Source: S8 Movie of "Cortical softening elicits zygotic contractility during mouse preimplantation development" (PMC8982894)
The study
The authors film living mouse embryos during the cleavage stages to study periodic cortical waves of contraction, movements of the actomyosin cortex that travel around blastomeres (the cells of the early embryo). They change cell size or the actin cortex and measure surface movement and surface tension.

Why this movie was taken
It belongs to the experiments that perturb the actin cortex. Two 2-cell stage embryos are shown side by side: left, DMSO (solvent control); right, 100 nM Latrunculin A (LatA), a low dose of an inhibitor of actin polymerisation. The grey image is transmitted light (phase contrast according to the methods); there is no fluorescent marker. The overlaid lines are velocity vectors from Particle Image Velocimetry between two consecutive images: magenta points upward, green downward. They are computed, not a stain, and may also pick up drift of the whole embryo. One image every 5 s, clock 0 to 595 s. Scale bar 20 µm.

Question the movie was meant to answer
How do the surface and contents of 2-cell stage blastomeres move over about 10 min with DMSO or with LatA, and do the two differ?

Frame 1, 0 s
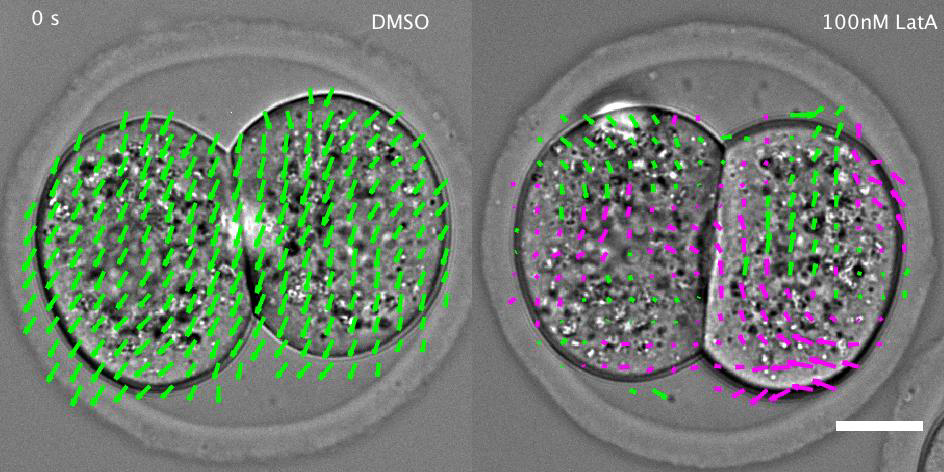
Each 2-cell embryo consists of two large blastomeres inside the zona pellucida, the glycoprotein shell that appears as a pale ring. Beneath each plasma membrane lies an actomyosin cortex: crosslinked actin filaments that myosin II pulls on, creating surface tension. In cleavage-stage mouse embryos, cycles of cortical activation and relaxation can travel around the cell as contraction waves, typically every one to a few minutes. Latrunculin A sequesters actin monomers. At 100 nM it should thin or soften the cortex without abolishing it, so the experiment asks whether a weaker cortex suppresses deformation or makes it easier.

Both embryos look intact, with smooth outlines and granular cytoplasm packed with organelles and vesicles, so the drug has not collapsed the cells. In DMSO, both blastomeres move in parallel, but the zona moves the same way by about 0.1 µm in 5 s, so this is mostly the whole embryo drifting. In LatA the zona moves little: the right cell shifts slightly up (under 0.05 µm) while the left barely moves down, so they do not drift as one. In this half the two-tone code separates sideways motion, and the arrows' thick ends give direction. The LatA blastomeres also share a longer, straighter contact, but embryo variation or orientation could explain that. One field cannot establish a wave.

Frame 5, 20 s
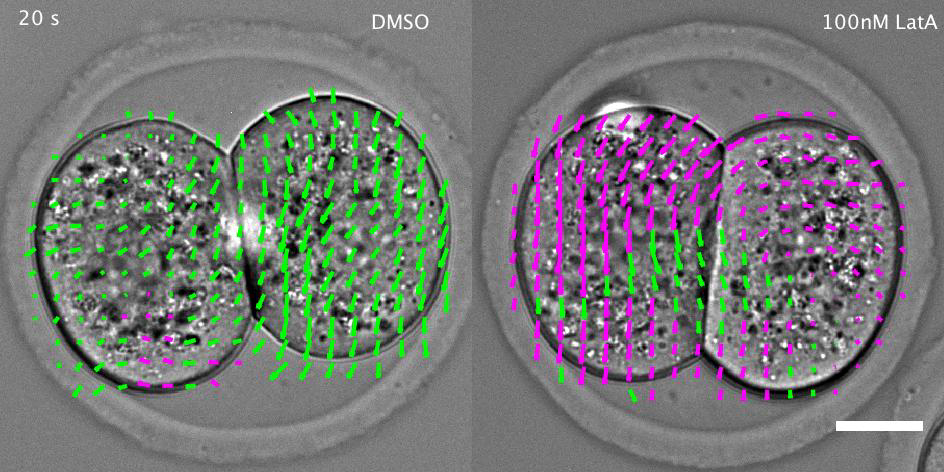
The left LatA blastomere makes the first strong movement: at 20-25 s its surface and interior move down together along the contact by 0.15-0.2 µm in 5 s, while the right cell hardly moves apart from its upper part sliding toward the contact. The two cells share one zona, which stays nearly still, so stage drift cannot explain this. It could be a cortical pulse pushing the left cell against its neighbour, or that cell rolling; a softer cortex might make either larger. The motion is largely uniform within the cell, so it does not by itself show a change of shape.

In DMSO, much of the downward motion of both cells belongs to the zona, which travels about 0.3 µm in the first 20 s and then slows. Relative to it, the left cell creeps up and the right cell down, each by less than 0.05 µm in 5 s. This leaves far less independent motion than the long arrows suggest, because arrow length is scaled differently from field to field and between embryos. Twenty seconds is too short to identify a contraction cycle or to attribute the difference to the drug.

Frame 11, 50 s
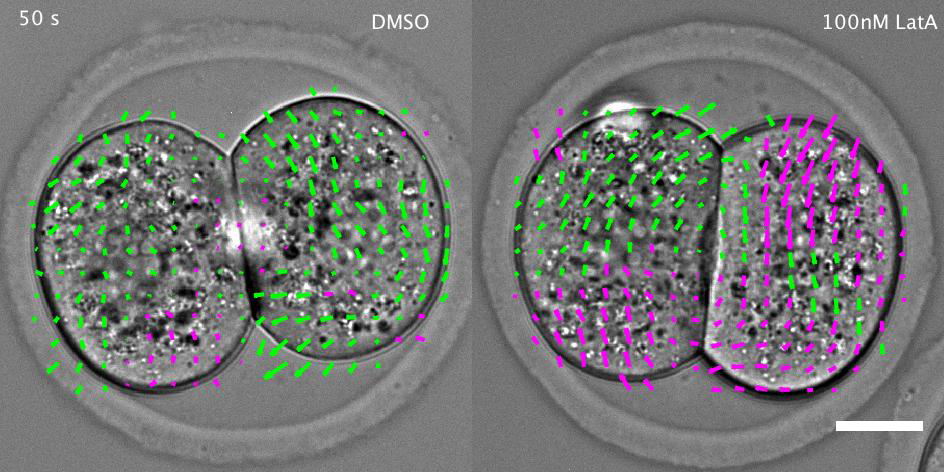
The right DMSO blastomere shifts down within the zona, most clearly at 30-45 s, and nearly stops by 50 s, while its left neighbour moves little. The zona now drifts slowly, so this motion of about 0.05-0.08 µm per 5 s is the cell's own. It could be a slow pulse of cortical tension, but the nearly uniform motion of surface and interior also fits that cell shifting or rolling slightly.

In LatA the blastomeres exchange roles. The left cell continues down beside the contact at 30 s together with the lower part of the right cell, pauses while its contact side turns sideways near 40 s, and by 50 s moves up. The right cell then moves down, its upper half more than twice as fast as its lower half. Opposite motion of the two cells is not drift, and the faster upper half means that the right cell is shortening parallel to the contact, as a contracting cortex could make it do. The left cell's turn from down to up takes tens of seconds, the pace expected of cortical pulsing, but one reversal is not a period.

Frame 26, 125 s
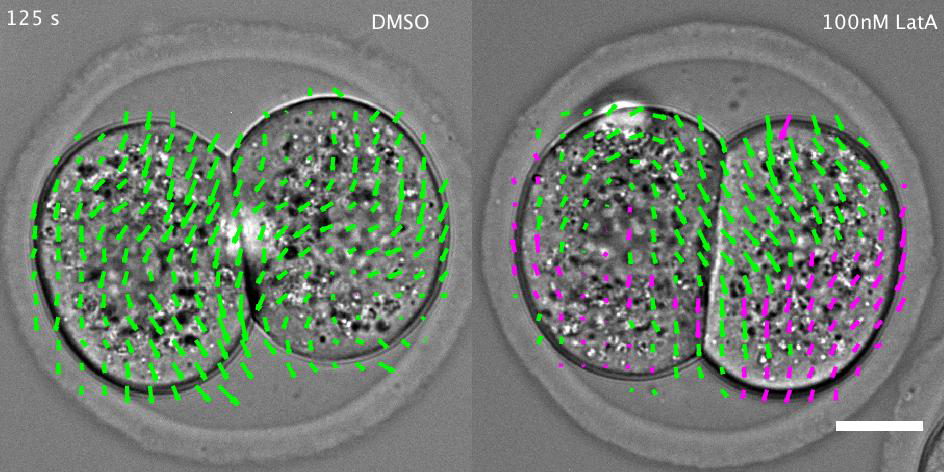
The LatA blastomeres begin to repeat their movements. The right cell shortens parallel to the contact near 75 s, its upper part moving down while its lower part moves slightly up, and between about 50 and 80 s it loses nearly 1% of its length in that direction. Meanwhile the left cell rises at up to 0.1 µm per 5 s around 80-95 s, undoing its earlier descent, and turns again near 110 s. By 125 s its contact side moves down while its outer flank moves up, and the right cell moves down as a whole. Left and right thus move out of step, so whole-embryo rocking is a poor account. Cycles of cortical tension in each cell, displacing cytoplasm beneath a softened cortex, fit better, although rolling could contribute.

The DMSO cells alternate between quiet and weak motion: the right cell's lower half moves sideways at 60 s, its outer part rises at 80 s, the left cell descends near 100 s, and both move mainly down by 125 s. Each step is below about 0.06 µm in 5 s and little shape change accompanies it, so shifting and rolling remain likely. No drug effect can be claimed from single embryos.

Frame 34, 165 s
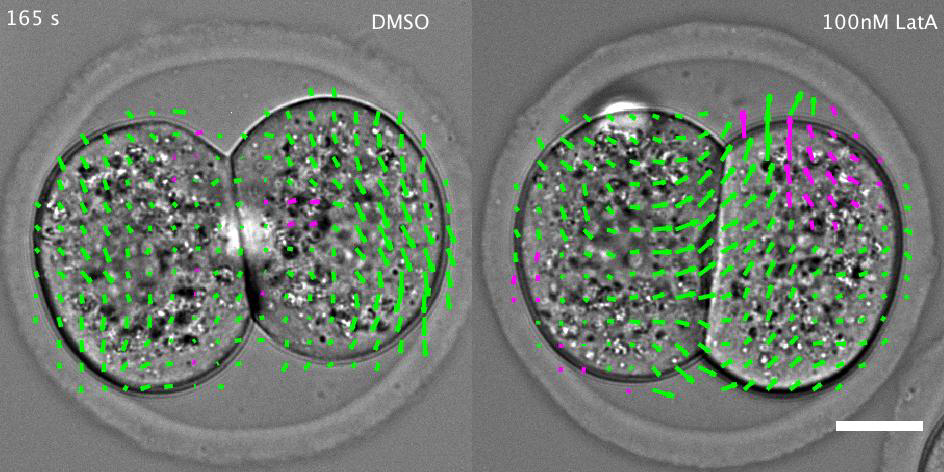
The left LatA blastomere makes a second strong descent, about 125 s after the first. At 130-145 s it moves down by roughly 0.1 µm per 5 s while its neighbour moves much less, and at 150 s its contact side is still descending as its lower part slides toward its outer side. By 165 s motion turns sideways toward the contact and the right cell's upper part rises. Its lower margin now stands about 0.6 µm farther out than near 110 s. This return supports a slow cycle in that cell, probably cortical tension shifting it against its neighbour, though two descents are too few to fix a period and rolling could look similar.

The DMSO embryo moves weakly. At 130 s its left cell moves up along the outer flank, sideways along the lower margin and down beside the contact, a circulation that fits a slight roll in the zona better than shortening. Both cells move down at 140 s, partly with the zona, and up around the contact by 150 s. By 165 s the left cell is nearly quiet while the right cell's outer flank moves down. Such small reversals within about 10 s are fast for a contraction cycle and probably largely rocking.

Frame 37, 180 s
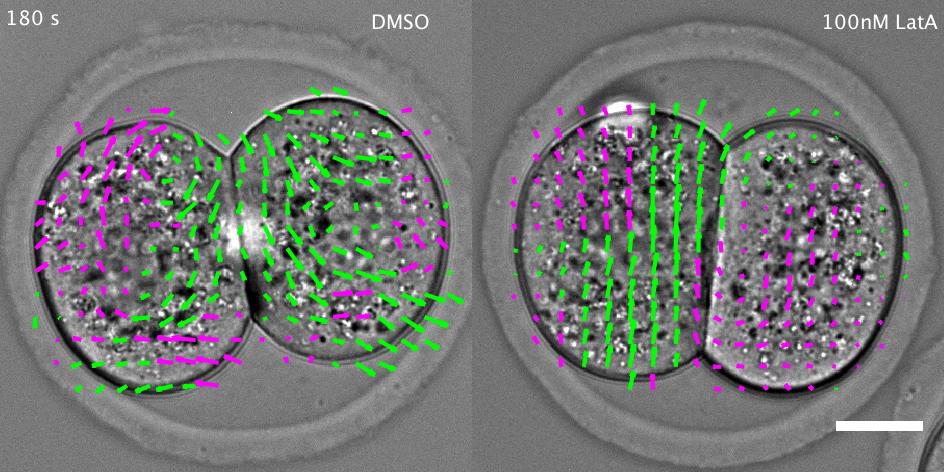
The left LatA blastomere reverses again and rises. At 170 s its contact side moves obliquely up and toward the contact, and by 180 s the whole cell moves up by 0.1-0.14 µm in 5 s, fastest beside the contact. The right cell is nearly quiet at 170 s and moves slightly down, especially in its lower half, by 180 s. Up-strokes near 90 and 180 s now alternate with down-strokes near 20 and 135 s, which fits repeated loading and unloading of a compliant cell by its cortex. The cells move in opposite directions, so shared drift is excluded; turning of the pair or rolling of one cell could still account for part of it.

The DMSO embryo moves several times less. The outer flank of its right cell keeps moving down at 170 s, with flow turning outward along the lower margin. By 180 s material on both sides of the contact moves down, and the lower parts of the two cells move slightly away from each other. Neither drift nor one rotation gives that divergence, but it amounts to about 0.03 µm, so weak cortical pulling and opposite rolling cannot be separated.

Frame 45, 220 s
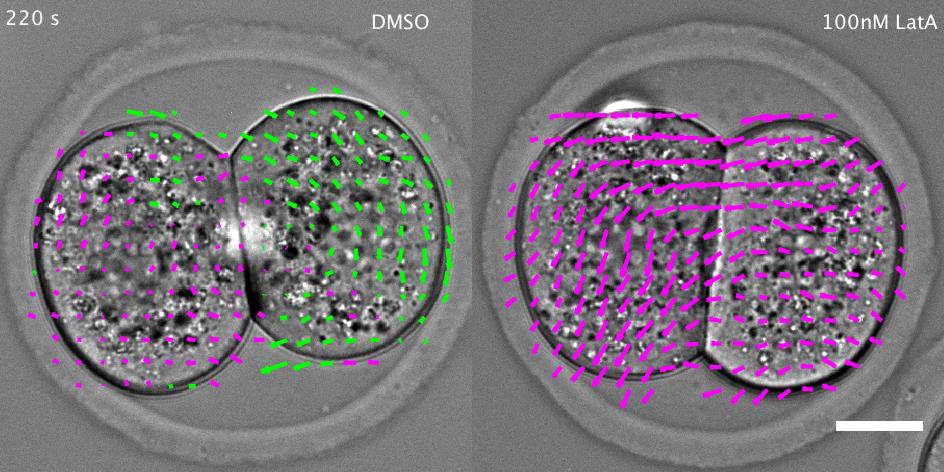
The left LatA blastomere changes shape as well as position. By about 205 s it is close to 1% wider perpendicular to the contact than shortly before, and its outer flank bulges outward by about 0.3 µm, more than any shift of the embryo gives. The quiet field near 200 s is a turning point: by 210 s this cell moves down by 0.08-0.11 µm in 5 s while the right cell rises. By 220 s both upper halves slide toward the left cell's outer side and the left cell's motion turns downward; the zona shifts the same way, so part of that sliding is drift. A cortex that tightens elsewhere and yields at the outer flank would produce such a bulge, and the alternation of the cells argues for pulses in each.

In DMSO the lower divergence fades by 195 s. The left cell moves slightly down by 200 s, the right cell and contact region move up by 215 s while the left cell's outer part stays nearly still, and the right cell's outer flank moves down by 220 s. These steps are small and fit pivoting in the zona.

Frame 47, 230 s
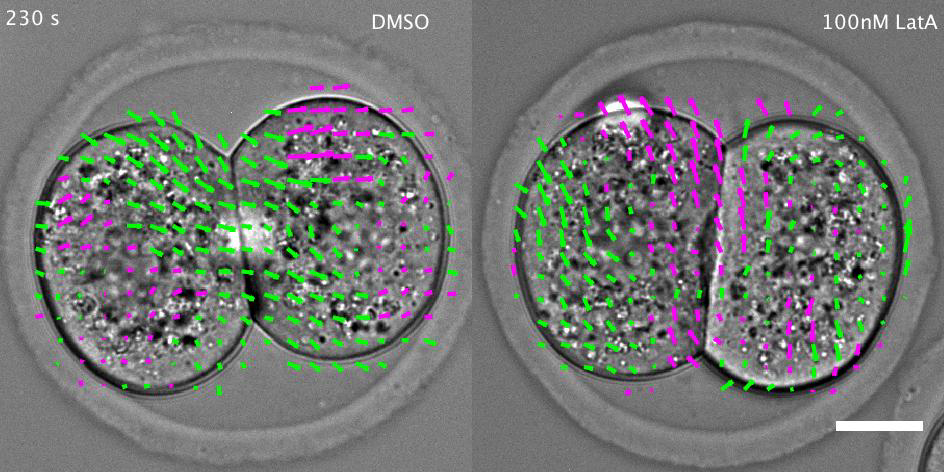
The left LatA blastomere circulates its contents while its bulge relaxes. By 230 s its outer flank moves down while material beside the contact moves up and toward the outer side, a circulation that drift of the zona cannot give. The right blastomere shows a weaker, roughly mirrored pattern, moving up next to the contact and hardly at all at its outer edge. Since about 205 s the left cell's outer flank has drawn back inward by some 0.4 µm, so uneven cortical tension driving cytoplasm along the contact and back along the flank is a good candidate; rolling of the two cells in opposite senses could add to it.

In DMSO, both cells move sideways from the left cell toward the right cell's outer side, and the arrows tilt downward in the left cell. The zona also moves slightly down, which accounts for that tilt. Motion that is continuous across the contact and similar in both cells favours the pair shifting together. The DMSO outlines hold. A single circulation, like the one in DMSO at 130 s, does not by itself separate the treatments, but only the LatA cell pairs it with a visible change of outline.

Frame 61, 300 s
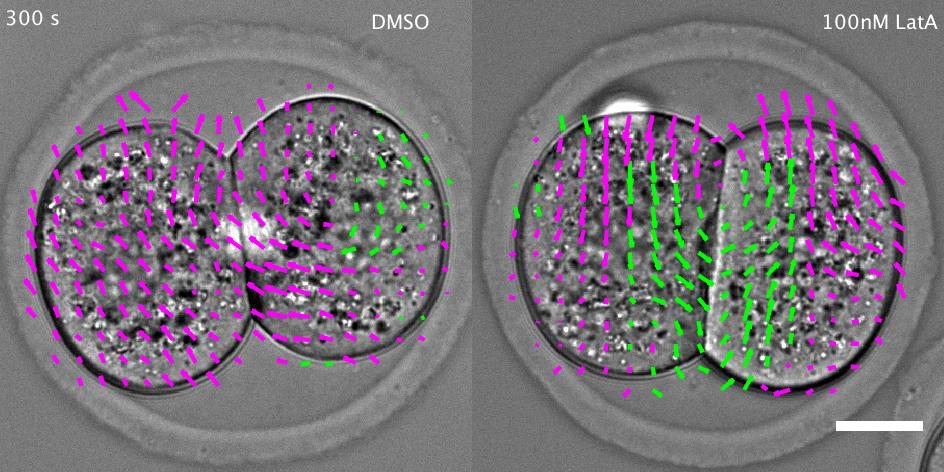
Both LatA blastomeres now deform and move out of step. The left cell is longest parallel to the contact near 255 s, then shortens by almost 2% by about 305 s, its upper margin moving inward by roughly 0.7 µm. This is the clearest sign of contraction so far. At 260-275 s the right cell moves down, and at 280-290 s the left cell follows while the right reverses. By 300 s the right cell rises and the left moves down toward the contact. The coherent oblique motion at 255 s is largely the zona shifting. A softened cortex yielding to myosin would permit these changes; rolling may contribute.

In DMSO, between 240 and 255 s the left cell moves down and the right cell up, with sideways flow along the lower margin, as if both turn together in the zona. The zona itself drifts down near 275 s and carries the cells, so that shared descent is not contraction. By 300 s the left cell and contact region move up while the right cell's outer part moves weakly down, a partial reversal. Its cells change length far less than the LatA cells.

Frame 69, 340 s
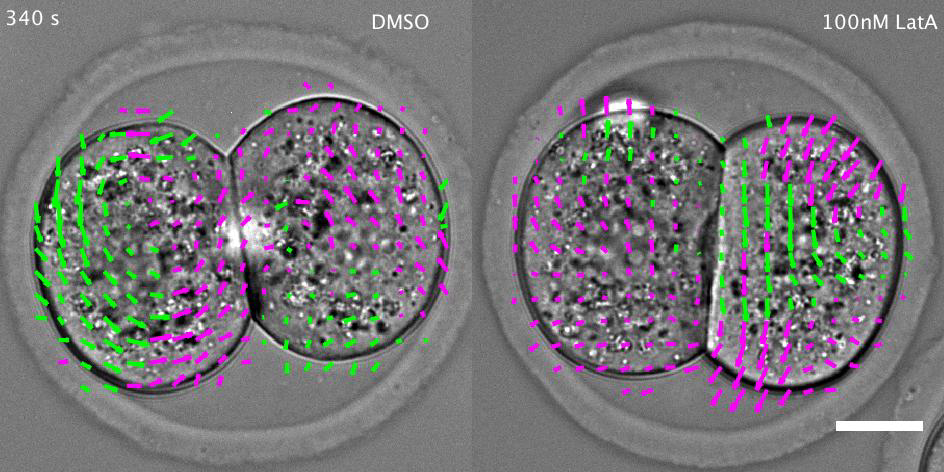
The right LatA blastomere swells upward and then recoils. It rises by up to 0.15 µm in 5 s around 310 s and more slowly by 320 s, and its upper free margin moves outward by about 1 µm between 285 and 330 s. The cell is then about 1% longer parallel to the contact and narrower across it. By 340 s its upper half moves down quickly while its lower half barely moves, so it begins to shorten. The left cell meanwhile turns from descending to rising. A local outward excursion with such uneven return is deformation, not rocking of the pair; a compliant cortex pushed out by tension elsewhere in the cell would explain it. The rest of that cell's rim moves much less, so the record shows a pulse rather than a wave followed around the cell.

The left DMSO blastomere turns within the zona. It moves up around 310 s; by 340 s its outer flank moves down, its lower margin toward the contact and its contact side up. That pattern fits slight rolling better than a local contraction, though cortical flow dragging cytoplasm could add to it.

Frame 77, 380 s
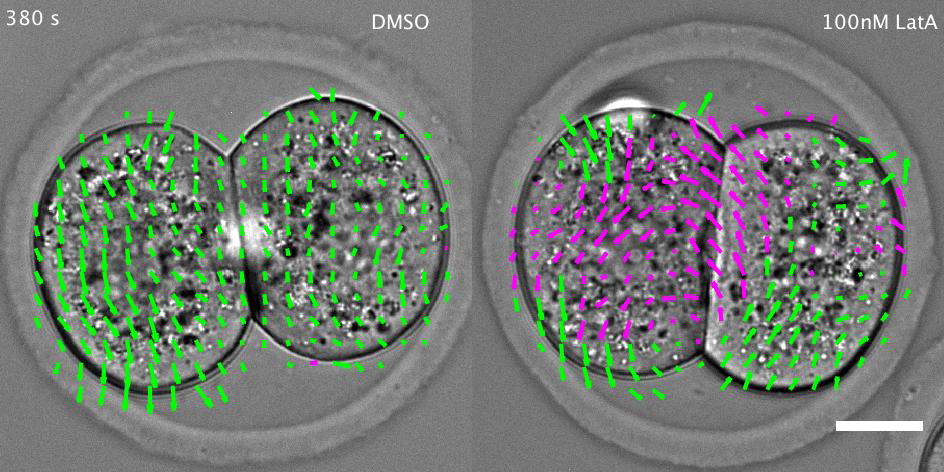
The right LatA blastomere completes its recoil while the left moves the other way. It descends at 350 s by up to 0.13 µm in 5 s and at 360 s moves down and toward its neighbour as the left cell rises, so part of this motion is the pair turning about the contact. It has nearly finished by 375 s. Its upper margin has come back in by about 0.8 µm since 330 s, so turning is superimposed on a real change of shape. By 380 s the contact side of the right cell moves up and the left cell's outer lower part down, starting the reverse stroke. Each stroke lasts some tens of seconds, compatible with cortical pulses.

In DMSO, the left cell stops rolling by 355 s and moves up with the contact region while the right cell's flow runs mainly sideways. Both cells then move down at 360 s, weaken into mixed motion by 375 s and move down together again by 380 s. Motion shared across the contact, below about 0.06 µm per 5 s, fits the pair shifting in the zona, and no comparable excursion of its outline is seen.

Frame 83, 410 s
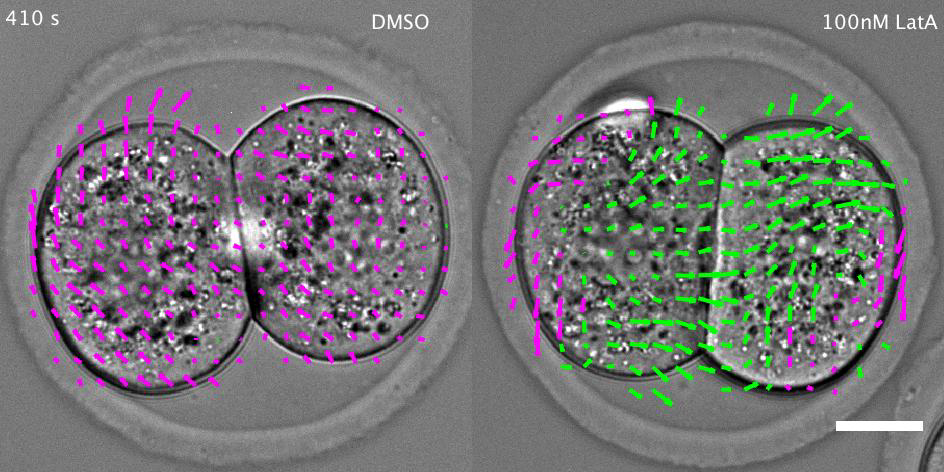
The LatA cells make another opposed stroke. By 390 s the left cell moves down, fastest in its upper half, the lower margin moves sideways and the right cell moves up, as if the pair turned about the contact. The left cell's unequal halves mean that it also shortens slightly along the contact. By 400 s the left cell still descends while the right cell's upper edge slides toward its neighbour, and by 410 s that edge reverses and flow crosses the contact. The descents of the left cell now come at about 35, 160, 235, 310 and 410 s, so the movement recurs, irregularly, about every 75-125 s. That is within the range expected of contraction cycles, although turning of the pair contributes.

In DMSO, the left cell's downward motion dies away by 390 s as the right cell moves down and outward. By 400 s the zona moves down too and explains most of what remains. By 410 s both cells move up, most clearly the left one. Each cell moves mostly as a block and the steps are small, so shifting in the zona is enough to account for them.

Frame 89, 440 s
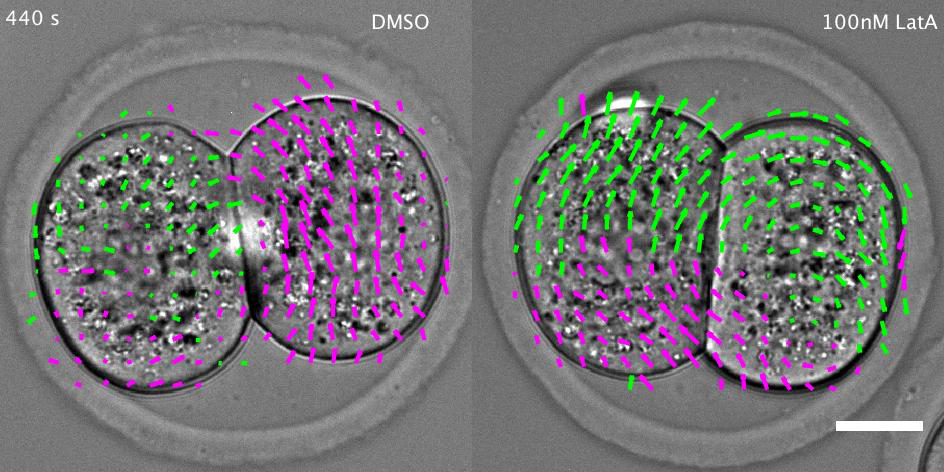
The left LatA blastomere rises again, and its contents do not move as a block. By 420 s flow turns from sideways across the contact to upward in its upper part, and at 430 s the upper half rises by about 0.11 µm in 5 s, more than twice as fast as the lower half, so the cell lengthens parallel to the contact. By 440 s it is still rising while the right cell's upper margin slides outward, its outer flank descends and its lower margin moves toward the contact. That last pattern looks like one rotation centred in the right cell. Cortical relaxation in the left cell and turning of the pair probably both take part.

In DMSO, the left cell rises by 420 s, most in its upper part, both cells move up by 430 s, and by 440 s the left cell is almost still while the right keeps rising, by about 0.05 µm in 5 s. This could resemble a travelling wave, but it crosses the embryo in about 20 s, passes between two separate cortices and involves interior and surface alike, so a shifting pivot is likelier.

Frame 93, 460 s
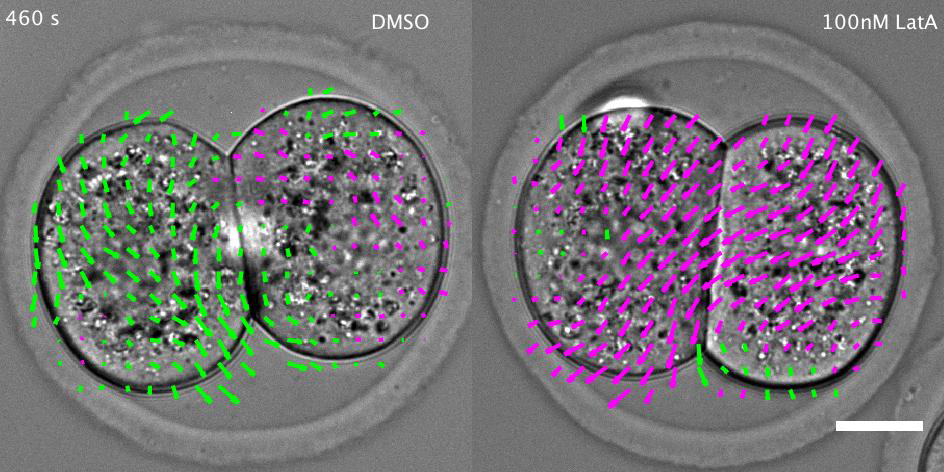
The LatA embryo again shows motion that rocking alone does not explain. By 450 s the right blastomere's lower half moves up by about 0.08 µm in 5 s while its upper half is nearly still. In-plane rotation or drift cannot give such a drop along the direction of motion. Local compression as a softened cortex yields to myosin could, as could the cell rolling out of the image plane; tracking the granules directly gives the same pattern, so mistracking is unlikely. By 460 s the right cell, the contact region and the upper left cell move obliquely down toward the left cell's outer side. The zona shifts that way by only about 0.03 µm, so this is mostly the cells shifting or turning within it.

In DMSO, upward motion spreads around the contact by 450 s. By 460 s the left cell's arrows point down, most strongly toward the contact at its lower margin, but the zona drifts down by a similar amount. Relative to the zona that cell is almost still and the right cell rises slightly. The DMSO cells show no compression like that in the right LatA cell.

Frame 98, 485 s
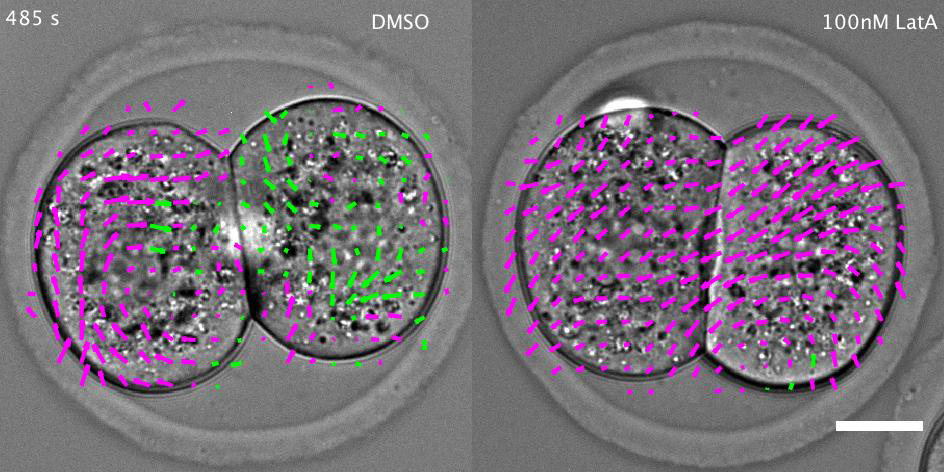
The right LatA blastomere contracts parallel to the contact. At 470 s its upper half moves down by about 0.1 µm in 5 s while its lower half stays nearly still, and by 480 s the upper half moves down as the lower half moves up. From about 465 s it is shortening by a total approaching 2% while it widens across, and its upper margin is pulled inward. A compliant cortex squeezing its cytoplasm would do this. The sideways shift shared with the left cell at 480 s is largely the zona moving, so it says little about coupling. The left cell moves down at 470 s and slows by 480 s. Out-of-plane rolling could add to the pattern, but the inward movement of the rim supports a true change of shape.

In DMSO, both cells appear to rise together by 470 s, but the zona rises by the same amount. By 480-485 s the left cell's outer flank moves weakly up and its lower margin away from the contact, around a nearly still interior. This fits a small roll within the zona, opposite in sense to 340 s, with cortical flow a possible addition. The right cell's motion is mixed.

